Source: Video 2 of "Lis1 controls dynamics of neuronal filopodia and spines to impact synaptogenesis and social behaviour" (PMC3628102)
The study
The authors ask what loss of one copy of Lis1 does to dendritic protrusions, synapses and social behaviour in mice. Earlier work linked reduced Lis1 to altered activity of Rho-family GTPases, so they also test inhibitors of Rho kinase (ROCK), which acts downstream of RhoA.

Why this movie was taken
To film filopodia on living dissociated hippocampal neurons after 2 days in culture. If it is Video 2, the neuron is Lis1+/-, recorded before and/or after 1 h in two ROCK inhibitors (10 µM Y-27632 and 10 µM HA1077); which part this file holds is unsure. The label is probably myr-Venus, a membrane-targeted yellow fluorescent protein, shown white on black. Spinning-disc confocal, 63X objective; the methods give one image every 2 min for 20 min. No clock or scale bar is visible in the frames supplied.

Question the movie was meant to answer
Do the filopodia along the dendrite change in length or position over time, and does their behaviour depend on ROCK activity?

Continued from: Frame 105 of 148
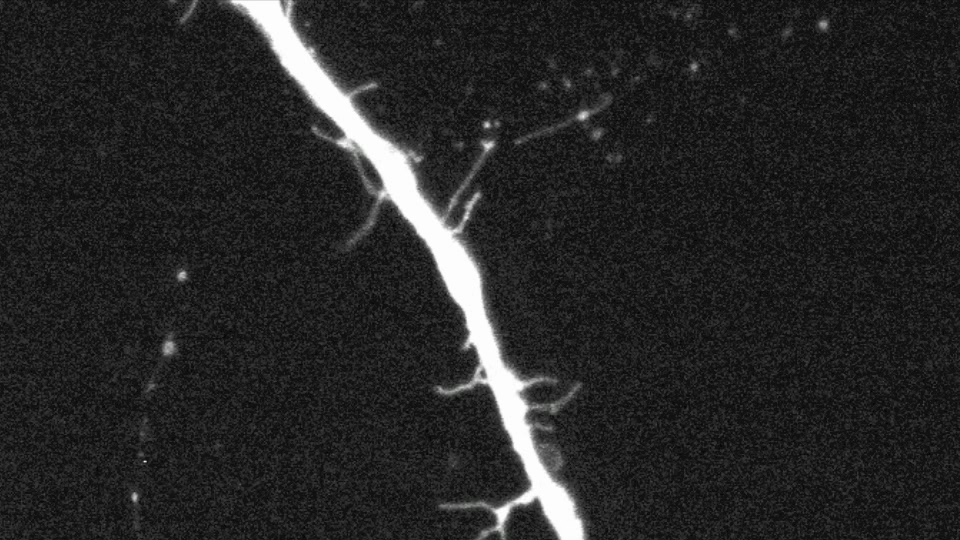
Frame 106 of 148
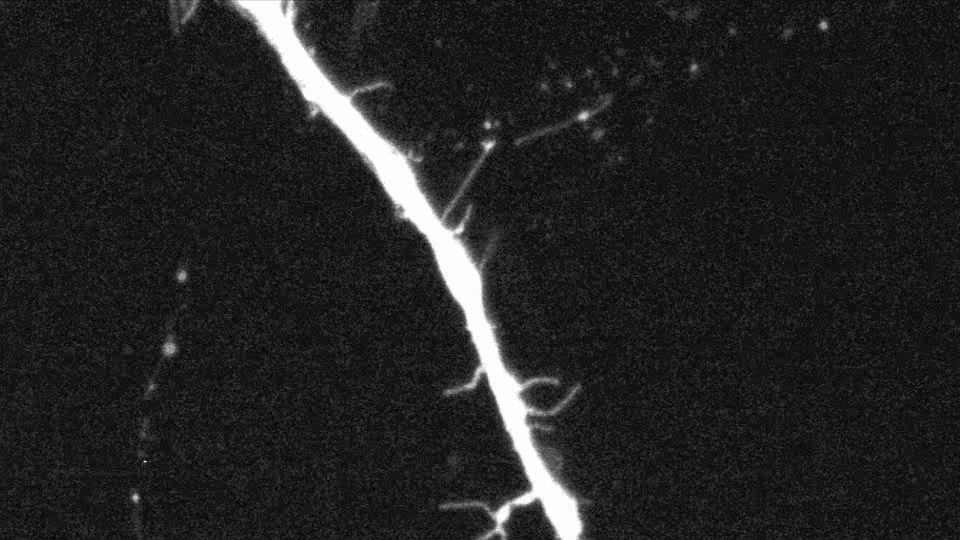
The neuron has cleared nearly all its free filopodia from the stretch of the upper flank facing away from the beads, while starting others elsewhere. The three processes that had opened out there are gone, leaving a low, rough bud near the lowest base and a small new one farther up. Unlike earlier losses, no strands lie beside the shaft, so withdrawal is now more likely than folding, although the saturated shaft could hide a strand lying across it.

Faint, broad processes have also appeared at the shaft's upper end, one on each side of it, with their bases out of view; they may be long filopodia sweeping in from there. On the bead side, another faint process has appeared just below the hooked filopodium, broadening toward its free end in the same way, so it is probably also mobile or partly out of focus. The hooked filopodium has shortened back to the same tip position it held before its last extension, while one higher up has lengthened.

The two-rooted base now has a single root, and the spike above it and the side bud are gone, so all were transient. The bent filopodium has also settled back to its tip position from before its long extension. The anchored tip and forked branch persist through another round of turnover. ROCK dependence remains untested.

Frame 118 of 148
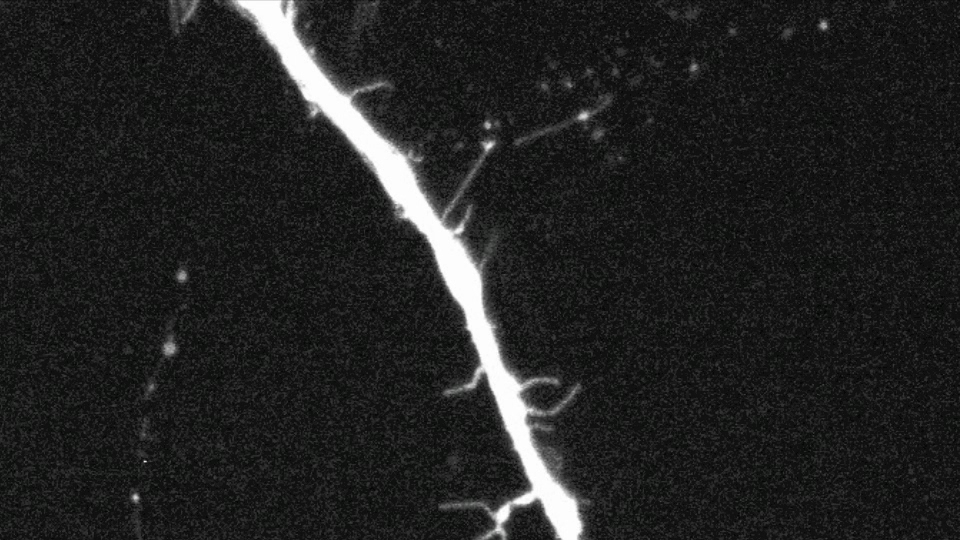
The neuron shows no new growth, withdrawal or swinging of its filopodia. The anchored filopodium and its hooked neighbour, the faint process just below them, the bent and curved filopodia lower down and the forked branch all keep their lengths and attachments. This is almost certainly the eighth image held on screen, so the nearly bare upper flank facing away from the beads is known from only one moment and does not show that filopodial initiation has stopped there.

The small bud farther up that flank is not a smooth swelling: it has a narrow, slightly forked tip. It could be a pair of very short filopodia starting out, or the curled remnant of a longer one, so my preference for full withdrawal over folding on that flank should stay tentative. The next new image should show whether the bud extends or is absorbed. ROCK dependence remains untested.

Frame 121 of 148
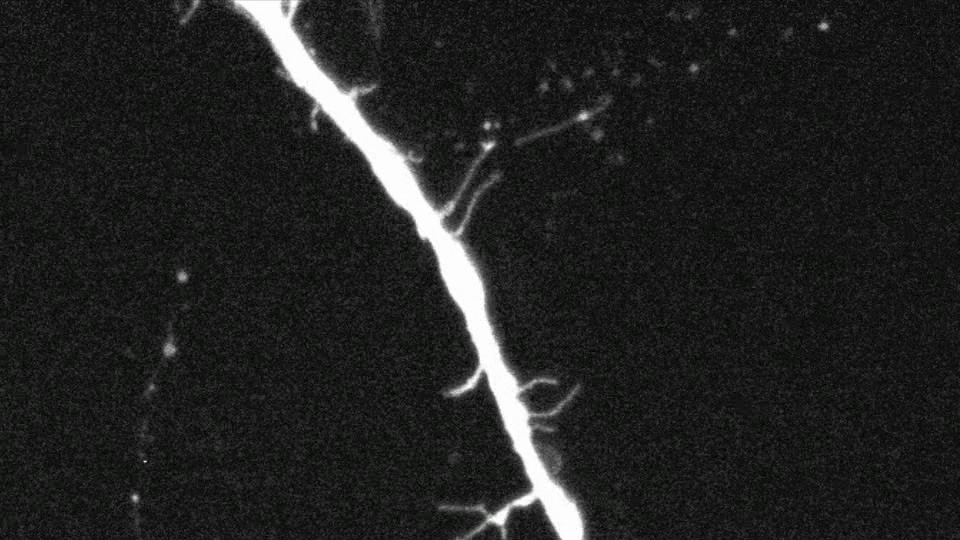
The neuron has resumed filopodial outgrowth on both flanks while removing other protrusions. On the flank facing away from the beads, the small forked bud has become a short filopodium, so this flank was not shut down. New tip assembly is the simpler explanation, though a curled remnant could have unfolded. The rough bud nearer the shaft's middle has largely flattened. Lower down, the bent filopodium has thickened, its signal rising to roughly twice its previous value near the bend while its tip stays put, probably because a second process now lies against it.

On the opposite flank, the hooked filopodium has roughly doubled its length and lost its hook, now running almost parallel to its anchored neighbour. It had shortened in the preceding interval, so net withdrawal can reverse to growth without the filopodium being lost. The faint process below it has gone, by withdrawal or by leaving focus, and the one higher up has shortened.

The anchored filopodium keeps its tip, but its base has bent and swollen, perhaps from local membrane accumulation or a short neighbour touching it. The forked branch persists with its fingers rearranged. ROCK dependence remains untested.

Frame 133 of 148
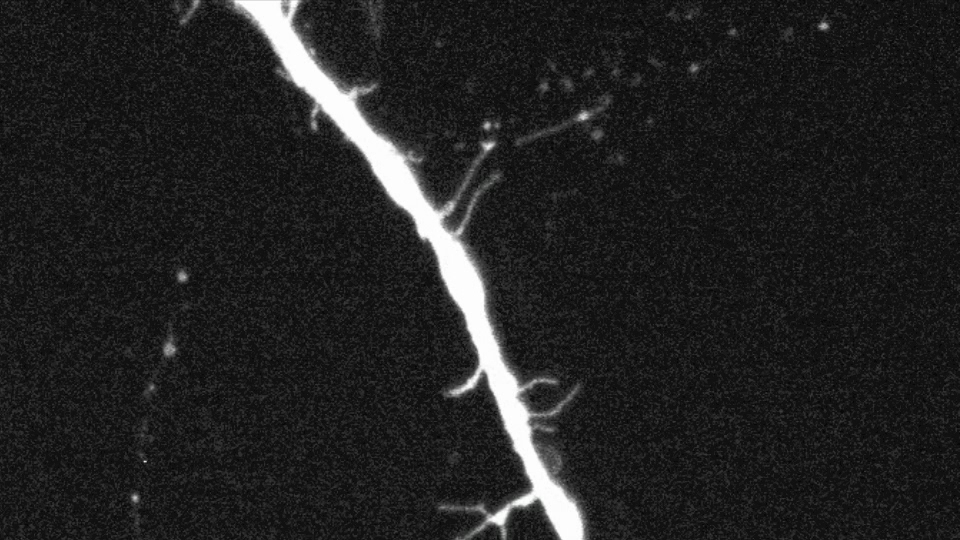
The neuron shows no new growth, withdrawal or swinging of its filopodia. The short filopodium on the upper flank facing away from the beads, the lengthened one beside the anchored filopodium, the bent and curved ones lower down and the forked branch all keep their lengths and attachments. This is almost certainly the ninth image held on screen, so it does not show that the renewed outgrowth has paused.

The formerly hooked filopodium has about twice its earlier length even when measured along its curve, so straightening alone cannot explain its gain. Tip assembly is therefore likely, although a segment swinging into focus could still add to it.

The forked branch has a thick stem leading to a bright, widened node from which its thin fingers radiate. That resembles a small growth cone, which would explain how the fingers rearrange while the stem persists, but the branch runs out of view, and microtubules, which would mark a maturing branch, are not labelled. ROCK dependence remains untested.

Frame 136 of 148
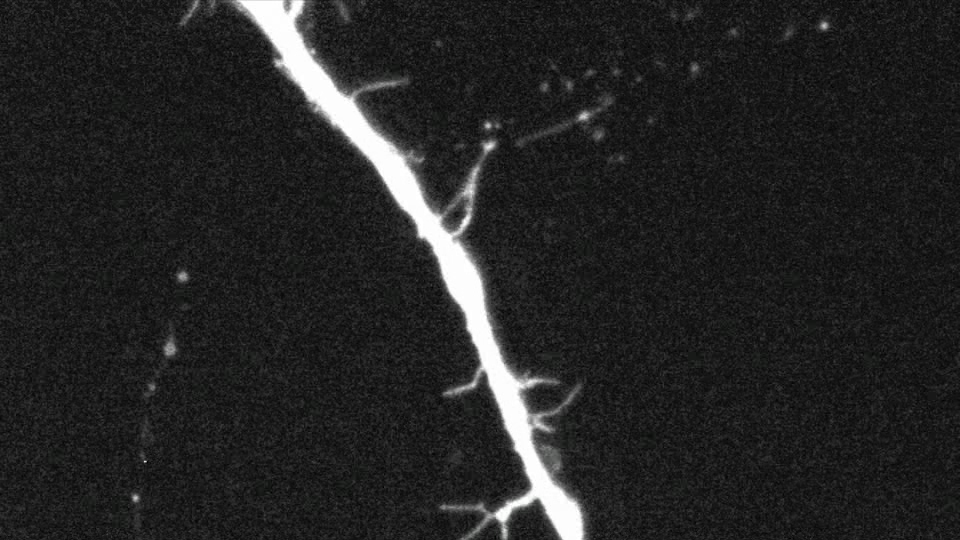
The neuron brings two neighbouring filopodia together while it keeps exchanging others. The lengthened filopodium beside the anchored one has swung across to meet it, closing a small loop above their separate bases. Beyond the meeting point the line is about twice as bright for a short stretch and then returns to single brightness before the beads. The filopodium therefore probably lies along its neighbour and has kept most of its length, rather than shortening to the contact. The anchored filopodium has shifted toward it while its tip stays at the beads, which fits adhesion with some pull, though simple overlap in projection is possible. A similar junction formed and was lost earlier, so such contacts are probably reversible. The swelling at the anchored base has gone, so it was transient.

Nearer the shaft's upper end, a short filopodium on the bead side has roughly doubled its reach, while the short one opposite has disappeared, by withdrawal or folding. Lower down, the bent filopodium is thin again with its tip unmoved, so its thickening was brief. Two small filopodia now touch near their bases, and the forked branch persists.

This recording alone does not test ROCK dependence.

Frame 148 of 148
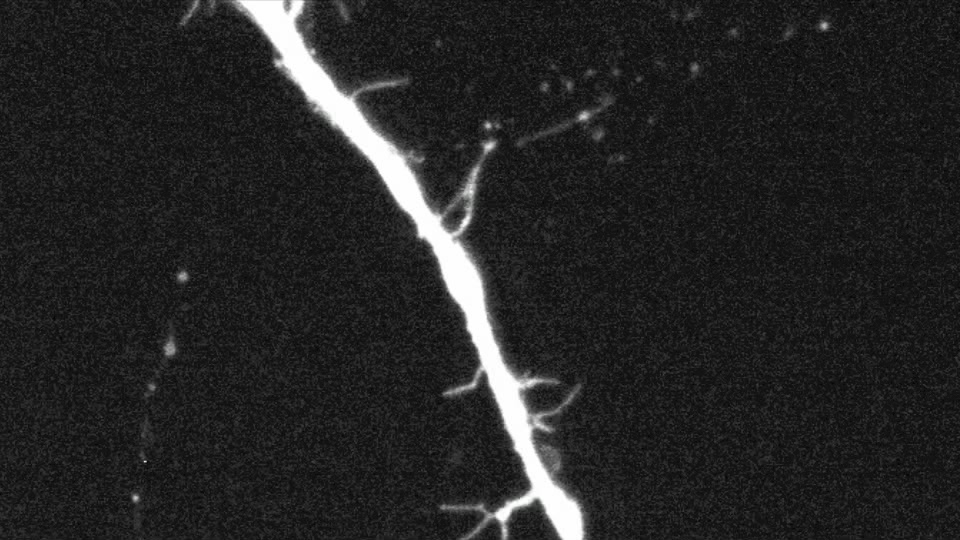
The neuron shows no new growth, withdrawal or swinging of its filopodia as the recording ends. The looped pair beside the beads, the lengthened filopodium nearer the shaft's upper end, the touching pair lower down and the forked branch are all unchanged, so this is almost certainly the tenth image held on screen. Whether the newest contacts last cannot be known.

Across the nine intervals between images, filopodia plainly changed length and position. Many free ones lasted only one or two images. A second class persisted throughout: the one ending at the beads, its hooked neighbour, the short one nearer the upper end on the same side, the bent and curved ones lower down and the thick forked branch. Several of these lengthened for a single image and then returned to their old tip position, consistent with selective stabilisation by adhesion or maturation.

The rounded structure beside the shaft has stayed in place throughout, which weakens my bleb reading: in other cells, blebs usually retract within minutes, so a stable vesicle or debris is now more likely.

This recording alone cannot answer the ROCK question. Its companion recording of the same dendrite makes a before-and-after pair likely, but one neuron whose drug state is not marked is too little to assign an effect to ROCK.

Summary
The young hippocampal neuron extends actin-filled filopodia from a dendrite-like process. In other work, their length reflects tip actin assembly against rearward flow, with adhesion deciding which persist. The file holds ten images for about 15 frames each, so at the nominal interval they cover 0–18 min. About ten protrusions were present at 0 min. From 2 to 8 min (frames 16–61), long, mobile filopodia appeared, swung and vanished on the upper flank facing away from the beads. At 10 min (frame 76) a bent filopodium lower down roughly tripled its length; by 12 min (frame 91) most of that gain was gone. At 14 min (frame 106) that upper flank was nearly bare, but a short filopodium grew or unfolded there at 16 min (frame 121), while the hooked filopodium beside the anchored one doubled its length. At 18 min (frame 136) these two neighbours met beside the beads. The filopodium ending at the beads, its hooked neighbour, a short one nearer the upper end, the bent and curved ones lower down and the thick forked branch lasted throughout.

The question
The movie answers it partly. Filopodia clearly change length and position: the bent one extends and withdraws across frames 61, 76 and 91, the streaked upper one swings outward or is replaced between frames 16 and 31, and free ones disappear between frames 91 and 106. The filopodium at the beads and a lower curved one keep their tips in place from frame 1 to frame 148. Two-minute gaps leave withdrawal, folding and movement out of focus hard to separate, and true rates unknown.

ROCK dependence cannot be settled, but a comparison exists. A companion movie shows the same dendrite, with the same beads and the same bent, curved and forked processes. This fits the paper's Lis1+/- neuron filmed before and after ROCK inhibitors. The companion probably comes first, because a strand near the beads straightens during it and is already straight here; if so, this recording is the treated one. Turnover is present in both, and overall change from image to image did not differ consistently. The clearest contrast is in reach: here, on three occasions, a filopodium extended about two shaft widths and was lost or shortened by the next image, while the companion's transient filopodia are mostly short, apart from one at the edge of the field. That could reflect ROCK inhibition, time or chance. The order is inferred, display settings differ, and there is one neuron and no vehicle control.

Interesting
1. *Fixed tips, moving shafts.* The filopodium at the beads bends and shifts its base while its tip stays put (frames 46–76, 136), and a lower curved one also keeps its tip, here and in the companion movie. Tip adhesion may protect filopodia from withdrawal. Moderately sure; image adhesion proteins with actin, or detach tips by laser.

2. *Return to an old endpoint.* Three filopodia grew past a long-held tip position and came back to it: the bent one (frames 61, 76, 106), the hooked one (frames 76, 91, 106) and the short one nearer the upper end (frames 91, 106, 121). The bent one also ends at the matching place throughout the companion movie. An adhesion or stable actin bundle there could limit withdrawal. Moderate confidence; use fast volume imaging with actin and adhesion markers.

3. *Reversible contacts between neighbouring filopodia.* The filopodium at the beads joined one neighbour, separated from it and later met another (frames 61, 76, 136). In cultured rat hippocampal neurons, dendritic filopodia form transient contacts rich in cadherin and nectin components, most lasting at least an hour (PMC3788765); the first contact here broke within one interval. Brief adhesion might pull or stabilise them, but overlap in projection is possible. Low confidence; combine volume imaging with cadherin labelling and blocking, and compare lifetimes of touching and isolated filopodia.

